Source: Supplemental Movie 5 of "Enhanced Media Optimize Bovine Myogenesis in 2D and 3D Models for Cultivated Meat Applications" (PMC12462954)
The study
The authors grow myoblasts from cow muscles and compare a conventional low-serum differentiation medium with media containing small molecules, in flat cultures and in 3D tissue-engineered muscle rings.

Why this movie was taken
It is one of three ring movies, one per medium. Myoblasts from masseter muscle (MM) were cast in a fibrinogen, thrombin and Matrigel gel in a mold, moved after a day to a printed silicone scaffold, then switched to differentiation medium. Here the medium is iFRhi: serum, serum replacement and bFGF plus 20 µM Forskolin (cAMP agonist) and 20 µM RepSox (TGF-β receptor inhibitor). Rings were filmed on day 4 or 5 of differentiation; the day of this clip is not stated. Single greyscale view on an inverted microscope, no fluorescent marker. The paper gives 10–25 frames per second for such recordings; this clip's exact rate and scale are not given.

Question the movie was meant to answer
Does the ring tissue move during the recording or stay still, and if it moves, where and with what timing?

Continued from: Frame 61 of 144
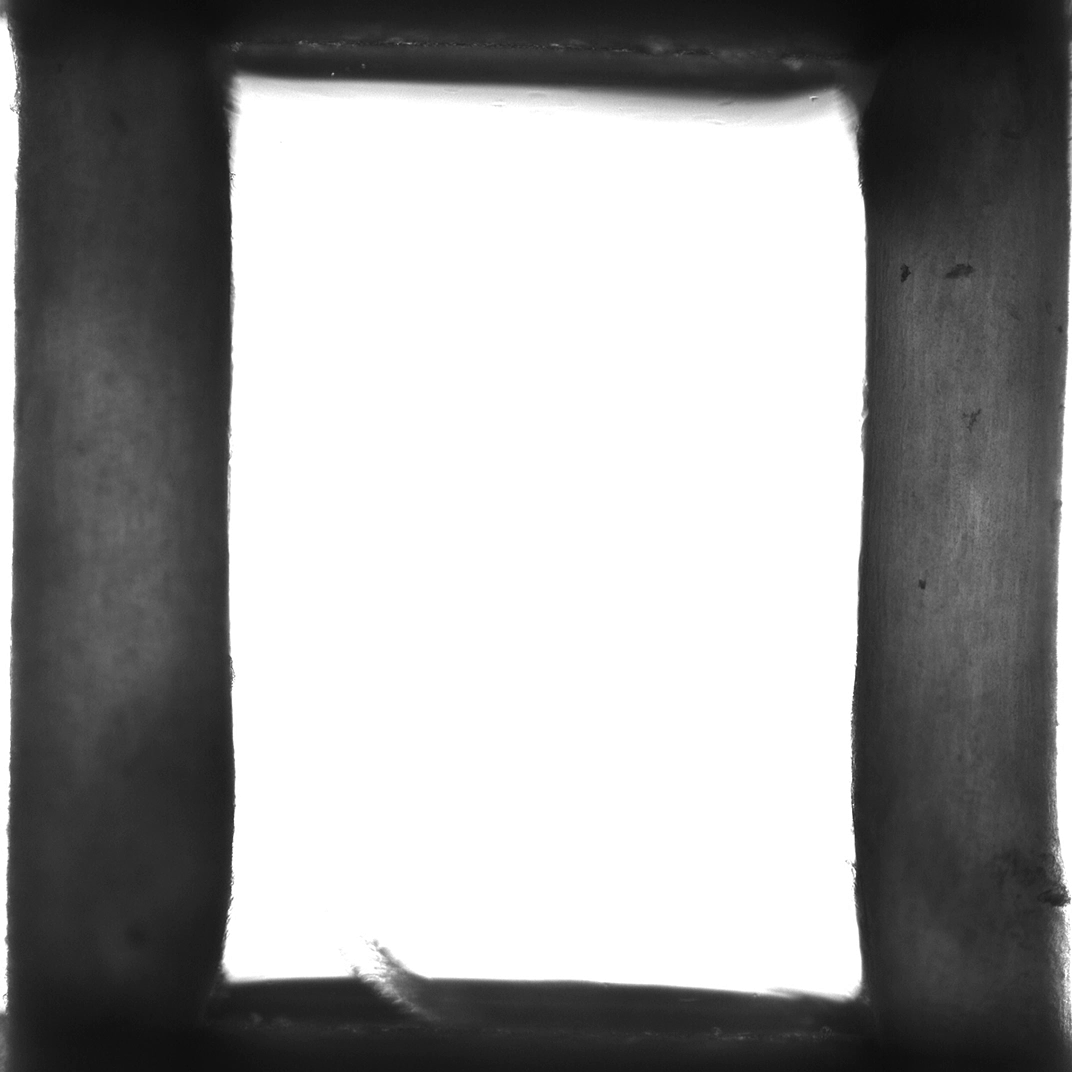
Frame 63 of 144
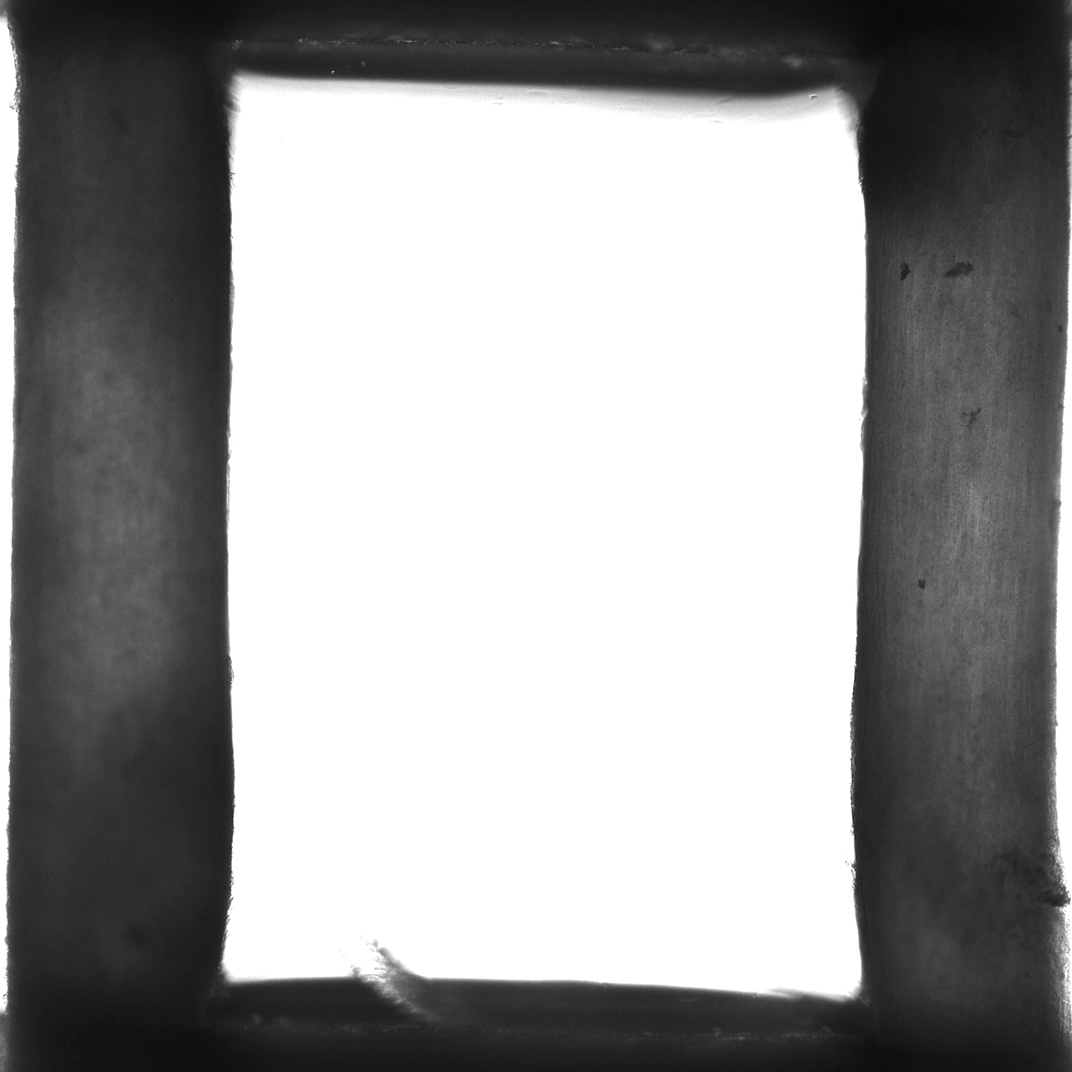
The ring relaxes from the twitch caught at frame 61. Over two frames the near support and paired flecks move back away from the far support, and the far support, after being pulled in slightly more at frame 62, moves outward as well. The stretch between the paired flecks and the lowest fleck regains about 0.4% of its length, most of it within one frame, and the out-of-focus arm loses its inward bow.

Relaxation takes about 0.08-0.2 s at the paper's rates and is almost done by frame 63. As calcium is pumped back into the sarcoplasmic reticulum and cross-bridges detach, tension falls and the bent silicone pulls the tissue long again. The pull was complete within about a frame, so return is somewhat slower than onset, the usual shape of a muscle twitch. The support therefore works as the spring that resets the tissue's length.

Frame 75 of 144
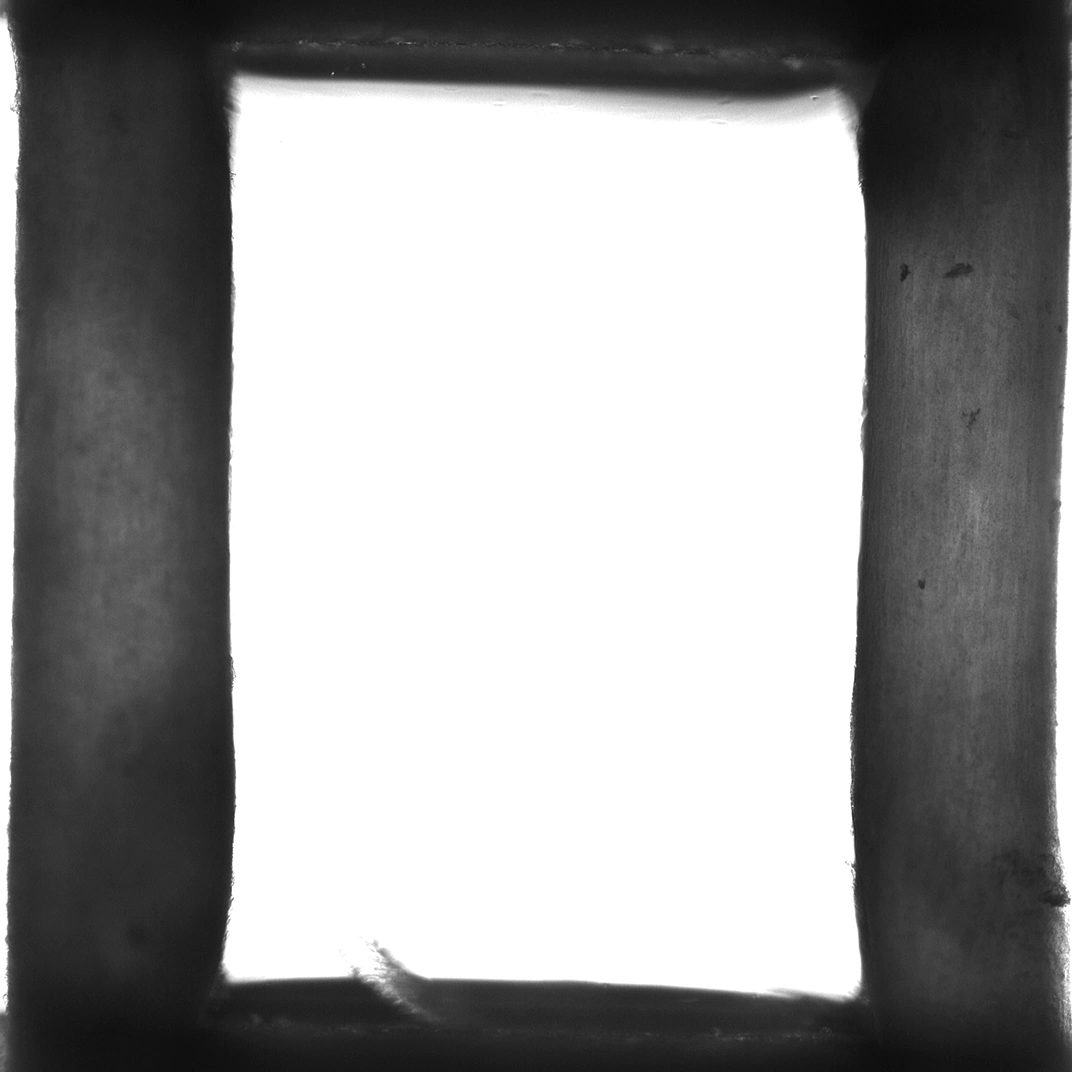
The ring completes its relaxation, rests briefly, and then fires three times. The supports reach their resting positions by about frame 65; full twitches follow at frames 68 and 72, each drawing both supports together by about 0.3% of the span and fading over the next two frames. Frame 75 catches the start of a third: the near support and paired flecks are already pulled in, the far support has hardly moved, and the out-of-focus arm is bowed inward by about 1% of its width.

These twitches reach nearly the same size each time, which suggests that much the same set of myotubes is recruited together. At the paper's rates they are about 0.12-0.4 s apart. That leaves time for the sarcoplasmic reticulum to clear most of the calcium, so they stay separate instead of fusing. No stimulus is described, so the firing is probably spontaneous.

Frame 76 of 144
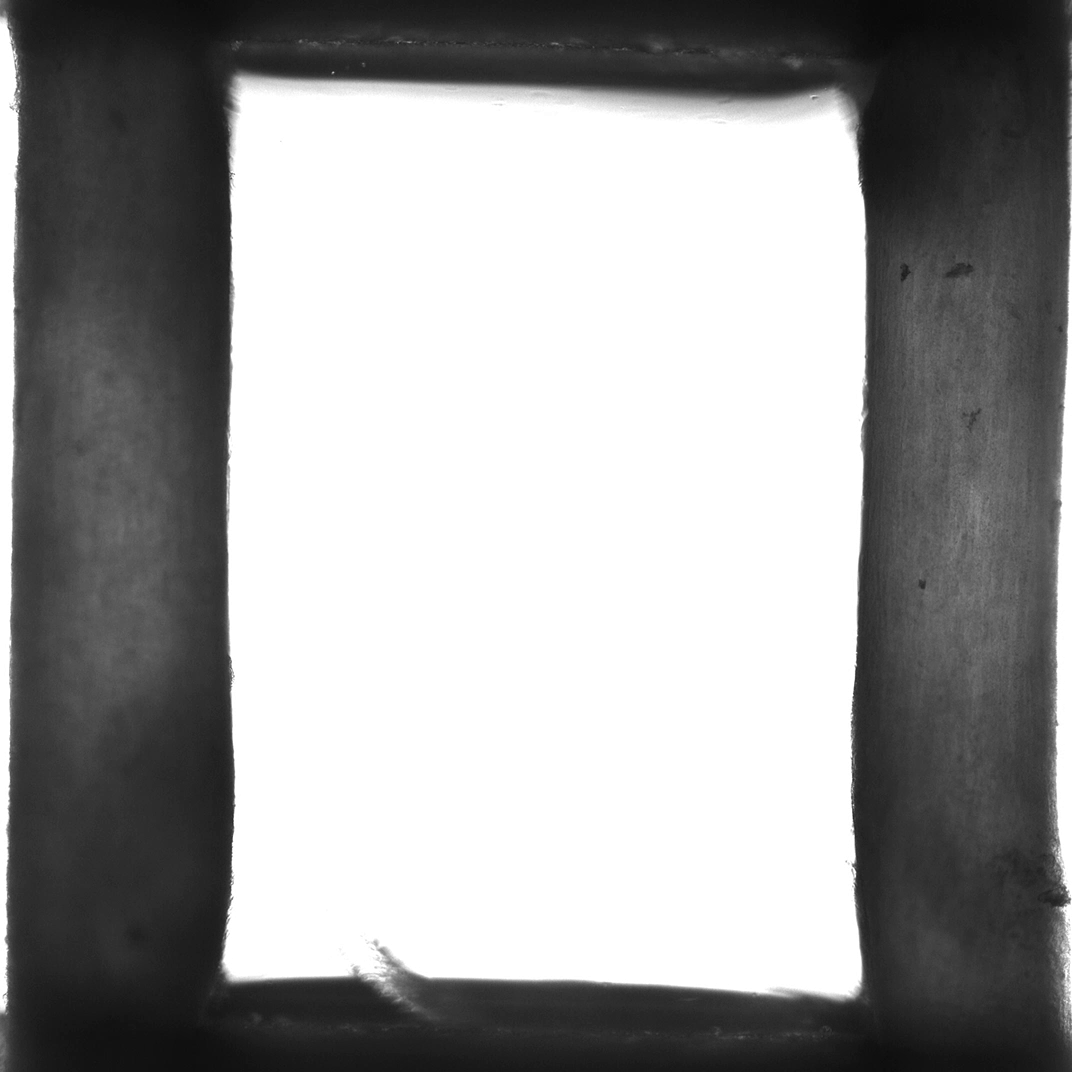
The twitch that began in the last frame moves into its second part. The far support is pulled inward, the near support and paired flecks give back nearly half of their movement, and the ring remains shortened by about 0.2% of the span. The out-of-focus arm snaps back from its inward bow, both margins moving together with no clear narrowing, and the sharper arm bends slightly outward.

This is the order seen at frames 3-4 and 6-7, so the bow and its return are a repeatable part of each twitch. The bow disappears while lengthwise shortening persists, so it is probably a brief imbalance: myotubes in parts of the arm pull first, then force evens out along the tissue and straightens it. The step takes about 0.04-0.1 s at the paper's rates, far too fast for remodelling. Passive sway of one arm would not pull the two supports together.

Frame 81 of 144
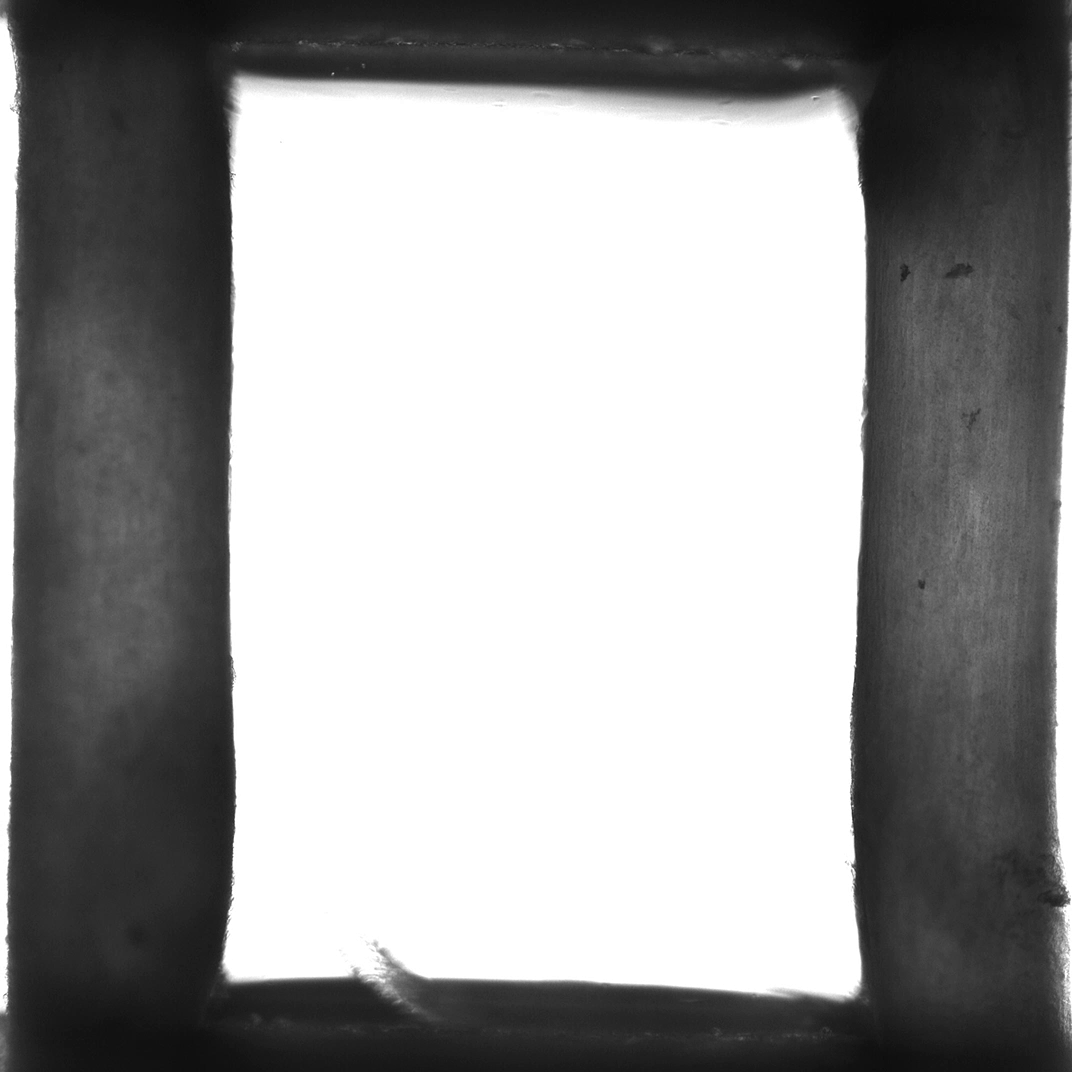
The ring relaxes, twitches once more and starts another twitch within five frames. The supports spread by frame 77, are drawn together by about 0.3% of the span at frame 78, spread again by frame 80, and frame 81 catches the next pull starting at the near support. The out-of-focus arm bows inward at 78 and more strongly at 81, when it shifts by about 1% of its width without narrowing.

Twitches at 75, 78 and 81 are three frames apart, roughly 3-8 per second at the paper's rates. The ring has not fully lengthened before each new pull, so some calcium and attached cross-bridges probably remain. Short regular runs like this can arise when each action potential is followed by a fixed recovery period, but the rests and the four-frame gap between 68 and 72 show that the rate is not fixed. How deep the bow looks depends partly on which moment of the pull a frame catches.

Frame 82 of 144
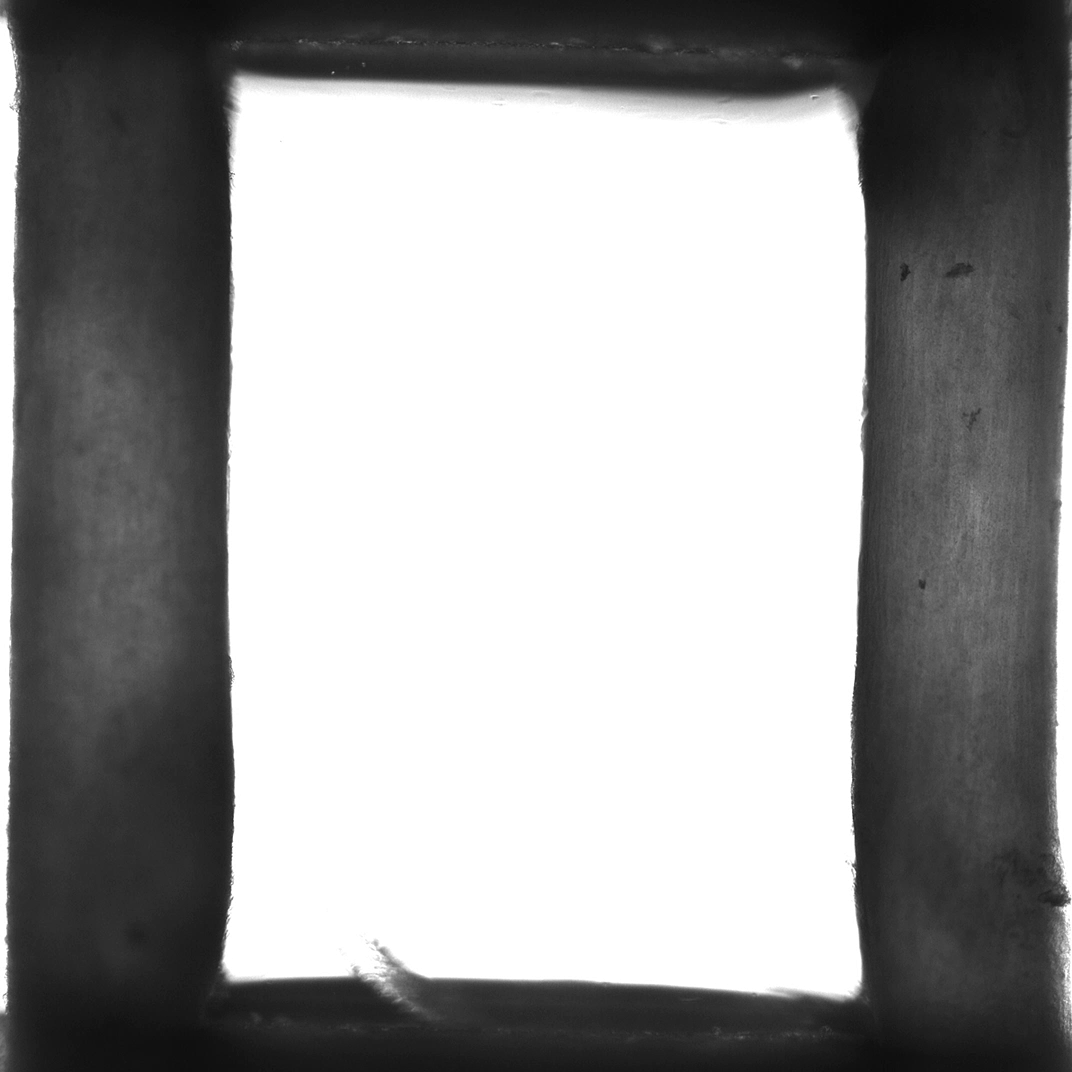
The far support is pulled in and the out-of-focus arm springs back from its bow, completing the pull that began in the last frame. The near support and paired flecks return about half way, so the ring stays shortened by about 0.2% of the span. The arm's margins, mottling and bump move outward together, most at mid-length, while the sharper arm bends slightly outward.

The sequence now looks stereotyped: near support and bow first, far support and straightening next. Either the pull spreads along the tissue or each frame is read from one end to the other; without finer timing the two cannot be told apart. Both readings still require active shortening, because the supports are drawn toward each other from a stable resting position.

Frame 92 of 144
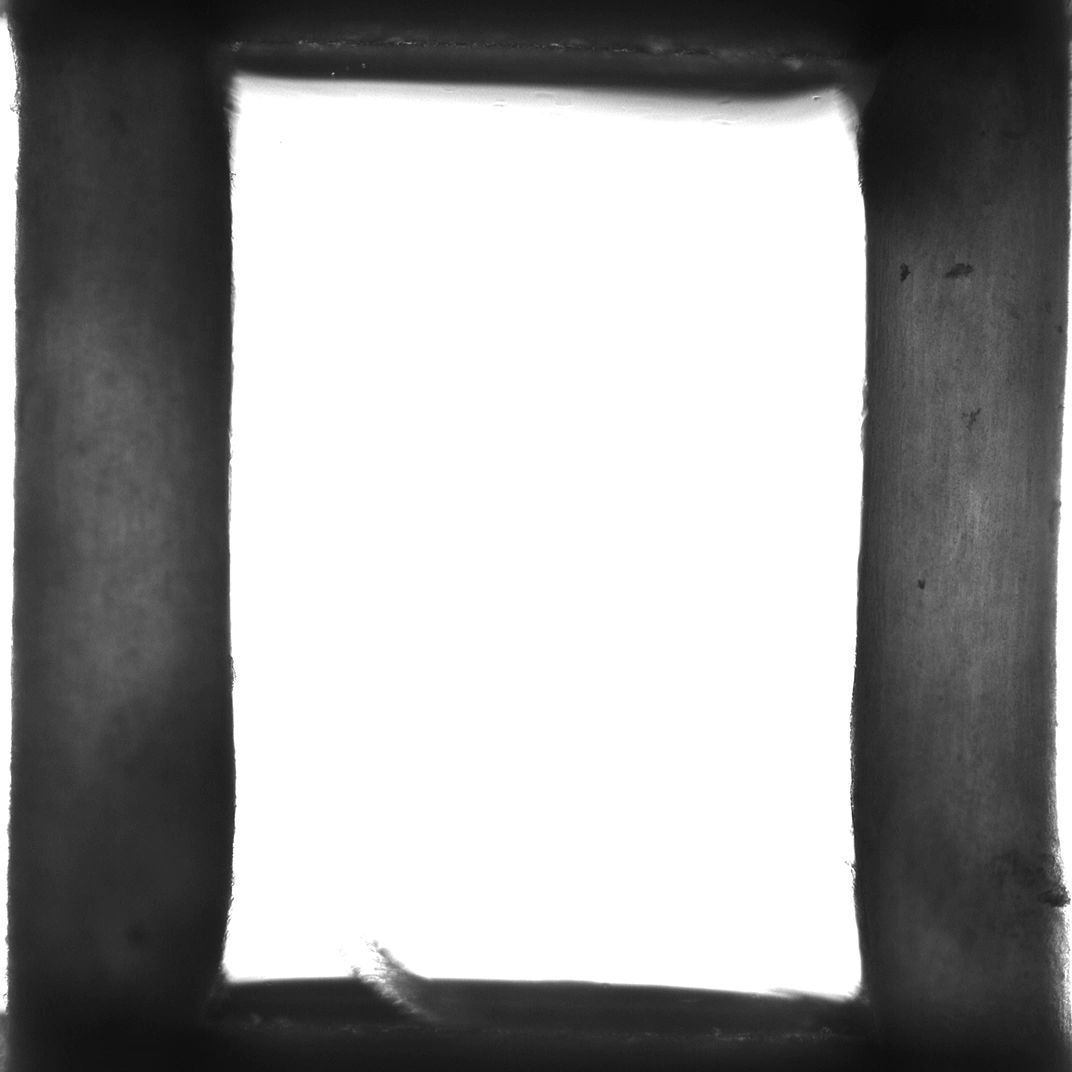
The ring relaxes, twitches, rests and begins another twitch. The supports spread after frame 82, close again by about 0.3% of the span at frame 85, then return to rest for about three frames. In frame 92 the near support and paired flecks are pulled in and the out-of-focus arm bows inward by about 1% of its width, with both margins moving together.

The gaps between starts are four and then seven frames, so the earlier three-frame spacing does not persist. Variable gaps with similar twitch size suggest that what changes is when the myotubes reach threshold, not how many respond or how much calcium they release. A pacing stimulus would probably be steadier, and scaffold vibration would not pause and resume at full amplitude. The resting position before frame 92 matches that before the bout, so the repeated twitches have left no lasting rise in tension.

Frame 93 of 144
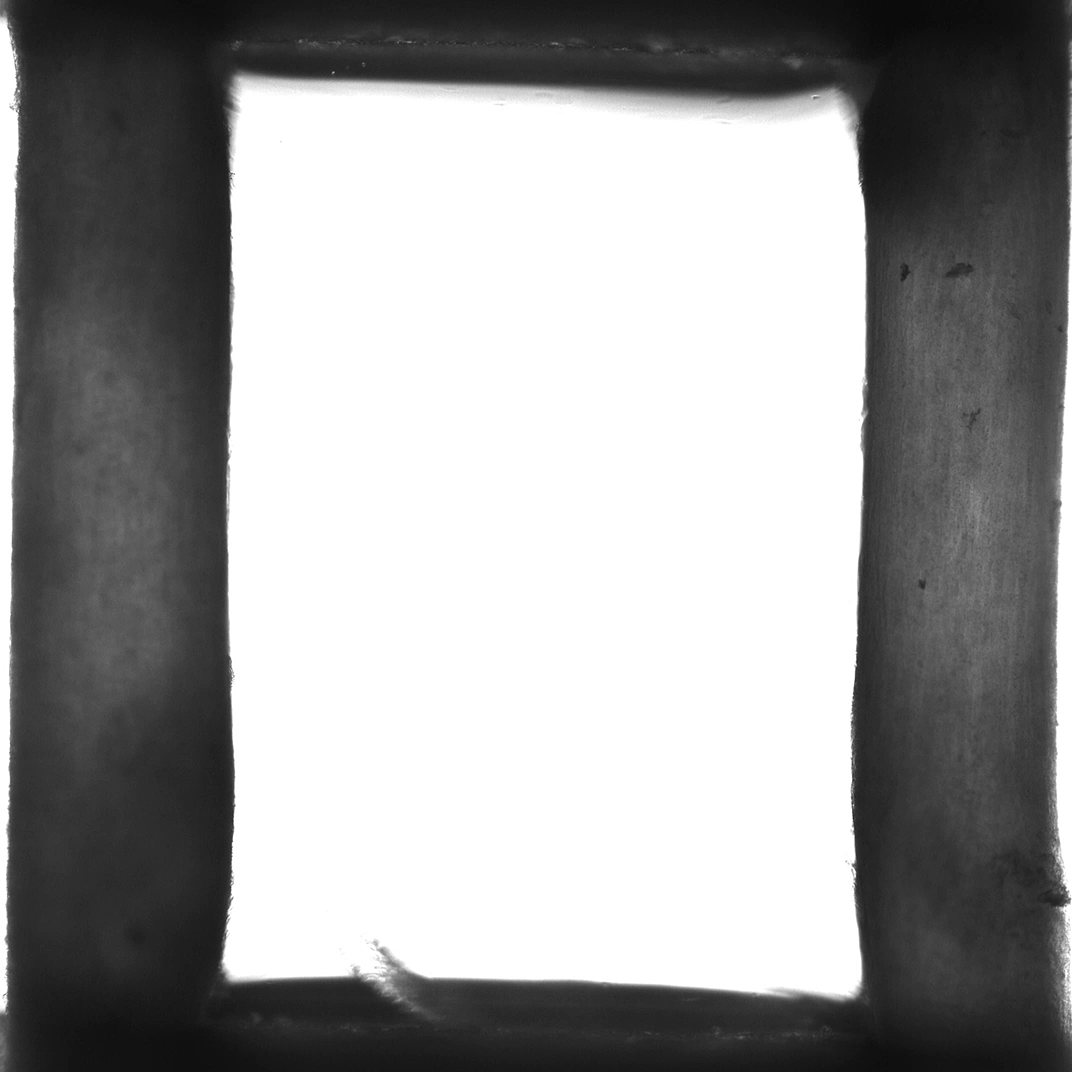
The twitch passes into its shortened phase: the far support is drawn inward, the near support and paired flecks give back about half of their movement, and the out-of-focus arm straightens. Its margins, mottling and inner bump return together by about 1% of its width, most near mid-length, while the sharper arm bends slightly outward.

The stroke is the same as at frames 75-76 and 81-82 although it followed a longer pause. Twitch form and size therefore do not depend much on how long the ring has rested, which fits nearly complete calcium recovery between beats. The straightening at this moment is not relaxation, since the supports are still held about 0.2% of the span closer than at rest. Muscle tension in both arms probably pulls the ring straight before it lengthens again.

